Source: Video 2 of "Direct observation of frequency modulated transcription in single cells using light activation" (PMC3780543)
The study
The authors put a steroid-responsive reporter gene into the genome of human U2-OS cells that also carry a chimeric ecdysone receptor. The receptor is activated by the steroid ponasterone A. They follow RNA synthesis at the gene in single cells to learn how steroid level relates to transcription.

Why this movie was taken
It is one of several live recordings of the integrated reporter in cells given 50 µM ponasterone A. The RNA carries 24 MS2 stem loops, which are bound by MS2 coat protein fused to YFP. This protein is made constitutively and carries a nuclear localization signal, so it labels the nucleus; where it gathers on newly made RNA, the transcription site can appear as a bright spot. Single greyscale panel; each frame is a maximum projection of 18 z-steps 0.5 µm apart, at 37°C. Frames are 15 min apart; the printed clock runs from 0 to 825 min (the caption says 15 h in total). The text says such series began about 24 h after adding steroid; this is not stated for this file. Scale bar 4 µm.

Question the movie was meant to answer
When is a transcription site visible in this cell, and how does its signal behave over time?

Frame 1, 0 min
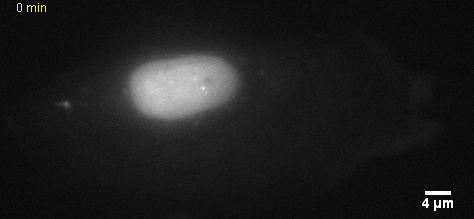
This human U2-OS cell carries a reporter gene whose transcription depends on a steroid. Ponasterone A binds the chimeric ecdysone receptor, which then acts at the reporter's promoter so that RNA polymerase II can make RNA carrying 24 MS2 loops. MS2 coat protein-YFP binds these loops as they emerge, so a gene with several nascent transcripts concentrates the protein above the freely diffusing pool. The spot's brightness therefore tracks the RNA held at the gene, which depends on initiation, elongation and release, and does not measure initiation alone. In a cell given 50 µM steroid, the experiment asks whether the gene transcribes steadily or switches between active and inactive periods.

At the start the gene appears to be on: one compact focus stands out in the nucleus, about 1.5 µm from the centre of a darker patch only about 1 µm across. The patch excludes some coat protein and could be a small nucleolus, another nuclear body or a fold of the envelope; in a related U2-OS line, nucleoli show as large shapes that take up coat protein (PMC4210818). The focus's singleness and compactness fit one integrated locus, though only persistence will tell it from a passing RNA particle or protein aggregate. The rest of the nucleus is filled with coat protein held there by its localization signal, while the cytoplasm is nearly dark, so the nuclear envelope is intact and the cell is in interphase. The faint speck outside the nucleus cannot be a transcription site.

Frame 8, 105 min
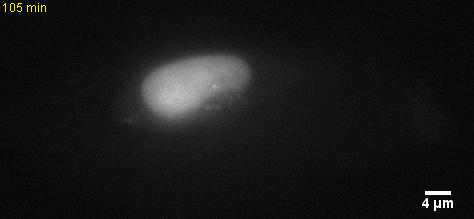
The gene stays on, at a lower and varying RNA load. The focus stands about 28% above the nearby nuclear pool at the start, falls to about 13% at 15 and 30 min, and recovers through 45 and 60 min to about 23% at 75 min. It eases slightly at 90 min and is clear at 105 min, without regaining its first strength. It keeps the same place in the nucleus as the nucleus shifts, which favours a chromosomal locus over a drifting RNA particle. In another U2-OS reporter, polymerase moves at about 2.6 kb per minute and finished RNA stays about 2 min at the gene (PMC4210818), so a signal lasting this long probably needs repeated initiation, though slow release could contribute. Sampling every 15 min cannot exclude short pauses. The first drop is not bleaching, because the surrounding pool is just as bright at 15 min; that pool dims modestly only by 60 min, while the focus is recovering.

The nucleus bends into a bean shape by 105 min, with small particles gathered outside the concave side. They are probably vesicles or lysosomes near the centrosome, and cytoskeletal force may be indenting the envelope. The coat protein remains nuclear, so the envelope is intact.

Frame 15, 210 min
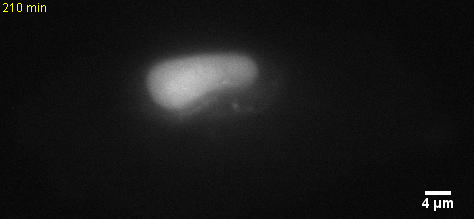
The gene stays active until at least 150 min, then its RNA load falls close to or below what can be detected. The focus is clear at 120 min, somewhat weaker at 135 min and clear again at 150 min, at the same site near the concave edge. By 165 min its excess over the surrounding pool has more than halved; it is barely visible at 180 min and lost in the nuclear background at 195 min. A faint, blurred point lies at the expected site at 210 min, which may be the first sign of recovery. If initiation slows or stops, finished transcripts leave within minutes and are not replaced, so the site would fade well within this interval. The free coat protein pool stays equally bright, so bleaching or shortage of reporter is an unlikely main cause.

The nucleus indents more deeply beside the locus from about 165–180 min, so a local change in focus or thickness could also hide a weak site, although the nuclear outline stays as sharp as before. This looks like a pause or a low-output phase, but full silence is not shown.

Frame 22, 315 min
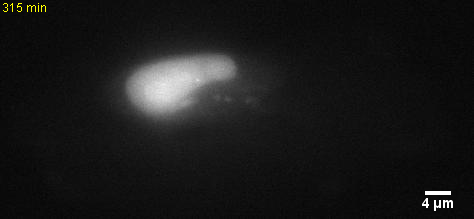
The gene carries a detectable RNA load again, so the dim period around 195 min was a temporary dip and not lasting shutdown. A small focus returns beside the concave edge at 225 min, is faint at 240 min, clear at 270 min and strongest of this interval at 285 min, then weaker but present at 300 and 315 min. Its return to the same place in the nucleus strengthens the case for one fixed locus. The steroid was not reported to change, so the receptor probably remained bound to hormone while a slower step at the promoter, such as chromatin opening or assembly of the transcription machinery, varied. Renewed initiation would reload the gene with nascent RNA within minutes, but focus could still contribute to the dip.

The nucleus indents further beside the locus, narrowing one lobe while the other brightens, probably because it is thicker. The site brightens to 285 min despite this deformation, so bending does not by itself prevent transcription.

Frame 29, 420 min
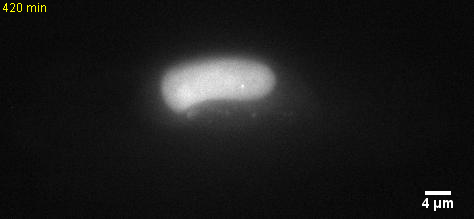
The gene is now in its steadiest active phase since the dip near 195 min. The focus is clear in every frame from 315 to 420 min, standing roughly 18–26% above the surrounding pool and strongest at 360 min. Several nascent transcripts are probably held there, with new initiation replacing those released; slower release could also raise the load. At 345, 375 and 390 min the focus looks drawn out, which could be RNA leaving the gene, a replicated locus or movement during the z-stack. Sustained output under steroid that was not reported to change fits a promoter holding a high-output state, though 15 min sampling would miss brief pauses. The free coat protein pool brightens by about a tenth meanwhile, so raw brightness slightly overstates the change.

The nucleus reshapes: the notch beside the locus eases by 345 min, and the broad lobe then narrows, leaving a slender, curved nucleus by 390 min. The locus stays in the same half of the nucleus but now sits farther from the concave edge, as expected if chromatin is carried along with the deforming envelope. Shifting cytoskeletal forces, perhaps with cell movement, could cause this. The focus stays clear throughout, so reshaping does not prevent transcription, although better focus may sharpen it.

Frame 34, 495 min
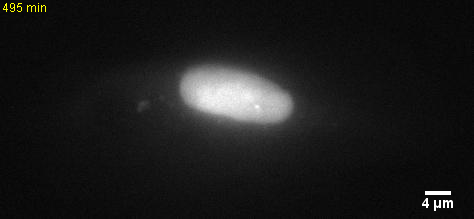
The gene stays active, with one brief drop in its RNA load. The focus is sharp at 420 min, weaker at 435 and 450 min, only a blurred patch at 465 min, then clear at 480 min and brighter at 495 min. A short lull in initiation followed by renewed loading would do this, since released transcripts are replaced within minutes. The blur at 465 min could equally be the site leaving focus while the nucleus turns, so this dip is weaker evidence for a pause than the one near 195 min.

The nucleus tilts and loses its concave notch, becoming a smooth oval by 495 min, so the earlier indentation was reversible. A cluster of cytoplasmic particles, first beside one tip, ends up well beyond it, probably because cytoskeletal forces move the nucleus and organelles relative to each other. The locus keeps its place in the same half of the nucleus, as a chromosomal site should.

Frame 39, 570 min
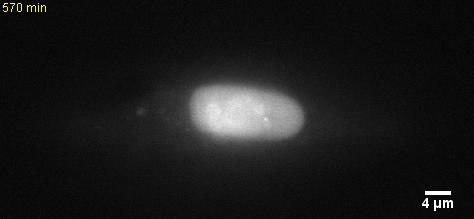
The gene remains active through most of this interval, with another short drop in detectable RNA. The focus is sharp at 495 min, smaller but clear at 510 min, lost at 525 min, faint at 540 min and distinct again at 555 and 570 min, in the same half of the nucleus. Released transcripts not promptly replaced, then renewed initiation, could produce this. The nucleus at 525 min is about as wide as in the frames before it, and its outline is no blurrier than at 540–570 min, when the focus is detected. Gross defocus or deformation is therefore not evident, but a locus hidden by local thickness in this single frame cannot be excluded. The dip is suggestive of a short pause rather than proof of one.

The nucleus broadens from 540 min and its coat protein signal becomes somewhat dimmer and patchier. It has probably flattened, because its total signal is almost unchanged, leaving less out-of-focus protein around the site. That could sharpen the returning focus without any rise in RNA load.

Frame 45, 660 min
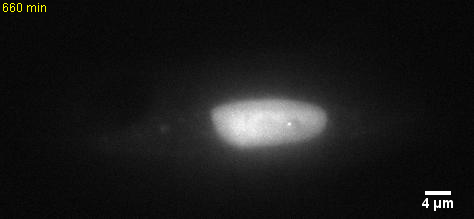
The gene passes through a short low-output phase and then reloads with RNA quickly. The focus is clear at 570 and 585 min, and slightly weaker but distinct at 600 and 615 min. At 630 and 645 min only a faint trace remains at its expected place, near the limit of detection, and at 660 min it is back as a sharp, bright point about 30% above the surrounding pool. Initiation probably slowed long enough for most finished transcripts to leave, then a group of polymerases started within 15 min of the last near-dark frame.

This is good evidence for a low-output phase: the darker patch beside the locus can still be made out at 645 min, and the nucleus changes shape only slightly. A small focus shift could still contribute, since the nuclear edge is crisper at 660 min.

The focus returns beside that patch, supporting a fixed locus. The nucleus and a cytoplasmic particle shift together, so the cell has probably moved as a whole, or the stage has drifted. The cytoplasm is now a narrow spindle with tapering tails at both ends, where it was a broad sheet at the start, so the cell has drawn in its spread edges.

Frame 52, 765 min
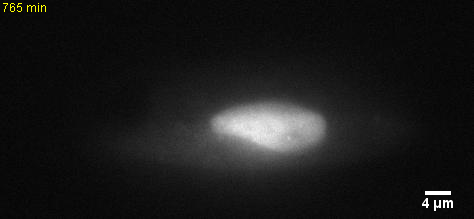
The gene now spends most of the interval at low output, so the reload at 660 min was short-lived. The sharp focus is gone by 675 min, faint at 690 min, undetectable at 720 min and barely visible if at all at 735 min. The picture at 705 min is an exact repeat of the one at 690 min, so the gene's state at 705 min is unknown. The focus returns as a small, clear point at 750 min and weakens by 765 min. A small group of polymerases probably finished and released their transcripts after 660 min, with few followers until a modest new round near 750 min. The dark patch beside the locus is still discernible at 675 min, which favours a real drop; the blurrier 720 min frame is weaker evidence. The focus returns beside the same patch, as a fixed locus should.

The nucleus draws in along one side from 690 min, tapering the half away from the locus and leaving a concave edge by 765 min. Cytoskeletal force is again the probable cause. The site reappears while this indentation persists, so the deformation does not prevent transcription.

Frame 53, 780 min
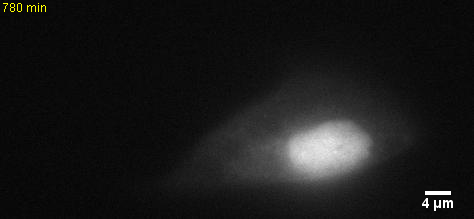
The cell probably lets go at one end and contracts, and its nucleus shortens and rounds up. The faint cytoplasm on the side away from the locus draws in from a long tail and becomes a triangular body while the opposite end stays nearly in place. The nucleus moves about 10 µm toward that end within one frame, its length falling from roughly 17 to 13 µm as the concave edge disappears. Release of adhesion and of cytoskeletal tension would explain this better than stage drift, which would not change shape. The coat protein stays nuclear, so the envelope is intact; rounding before mitosis remains possible but is not shown.

The gene's RNA load is low: only a faint point lies beside the small dark patch, in the position where the locus sat at 765 min, so a weakly loaded site is probable but near the detection limit. The load was already falling at 765 min, so low output may be continuing. The nucleus is no brighter than before it shortened, so extra thickness is not clearly hiding the site, although its edge is blurrier and defocus could weaken it.

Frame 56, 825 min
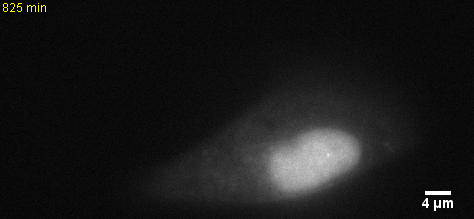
The gene is clearly on again: its RNA load rises from near detection at 780 min to a sharp point at 795 min, falls to a weaker focus at 810 min and is clear but small at 825 min. A group of polymerases probably started within one 15 min step, with modest further initiation following. The reload resembles the one at 660 min, but the nuclear outline is also sharper at 795 min than at 780 min, so better focus could explain part of the rise. The focus stays in the same half of the nucleus, as a fixed locus should.

The nucleus relaxes from about 13 to 14 µm, dims slightly and regains a notch by 810–825 min while the cytoplasm stays spread, so the contraction was not the start of mitotic rounding.

Over the whole recording, this gene fluctuates between detectable and near-undetectable output under steroid not reported to change. That fits switching at the promoter, though one cell sampled every 15 min cannot prove full silence.

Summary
Ponasterone A activates the chimeric ecdysone receptor, which drives the integrated reporter. Coat protein-YFP binds the MS2 loops on its RNA, so the focus reports RNA held at the gene, set by initiation, elongation and release together.

The gene is active at 0 min, drops to less than half its load by 15–30 min without stopping, and remains active until about 150 min. Its RNA falls from 165 min to below detection at 195 min, then returns from 210–225 min. The steadiest output spans 270–420 min, and activity continues to 615 min with short dips at 465 and 525 min. The site is only a trace at 630–645 min, reloads by 660 min, is mostly weak or undetectable from 675 to 735 min, and recovers modestly at 750 min. It is faint at 780 min, sharp at 795 min and still visible at 825 min.

Meanwhile the nucleus repeatedly bends and recovers. The cell narrows from a broad sheet to a spindle by about 585–660 min, then one end draws in and the nucleus shortens abruptly at 780 min, probably as the cell contracts. Coat protein stays mainly nuclear, so the cell remains in interphase.

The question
The movie answers this largely for this cell. One transcription site is visible in most frames: 0–150, 225–510 (blurred at 465), 540–615, 660, 750 and 795–825 min are the clearest. Its signal fluctuates between about 30% above the surrounding pool and no detectable excess: active phases last from under 30 min to several hours, separated by dips. It is undetected at 195, 525, 675 and 720 min and at the detection limit at 180, 630–645 and 735 min. The dips near 195 and 675 min are best supported, because the nuclear outline or the neighbouring dark patch stays visible; those at 465, 525 and 780 min are single frames, and focus or thickness may contribute. The 705 min picture repeats 690 min and adds nothing. Recurrence at the same place in the nucleus supports one locus. Switching at the promoter is a plausible cause: in other human cells, a cellular promoter stayed on for about 30 min and off for about 20 min on average (PMC4974459), and estrogen shortened the inactive periods of a responsive gene (PMC5825209). Sampling every 15 min, with intensity not calibrated to RNA number, cannot prove silence or give true on and off times. One cell at one dose says nothing about dose dependence; a companion cell at the same dose is reported to show a single pulse, so cells differ.

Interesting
1. The locus lies 1–1.5 µm from the centre of a dark patch in frames at 0–135 and 570–825 min. The two may be physically linked, and the patch could influence output. Confidence is moderate for the adjacency and low for identity: at about 0.5–1 µm across it is small for a nucleolus, and a projection can make separate structures look adjacent. Label nucleolar, nuclear-body and envelope proteins and measure distance in three dimensions against output.

2. The nucleus indents deeply by 300 min, is a smooth oval at 495 min and is notched again at 825 min. Cytoskeletal forces probably deform it reversibly without stopping transcription. Confidence is high for the reshaping, low for its cause. Image actin, microtubules and lamin, then inhibit myosin II.

3. The site brightens at 795 min, one frame after the nucleus shortens. Force might promote initiation, but coincidence or better focus is at least as likely, and similar reloading at 660 min came without such a contraction. Confidence is very low. Stretch or release cells on a deformable substrate, imaging every minute with a second nuclear marker to correct for thickness.

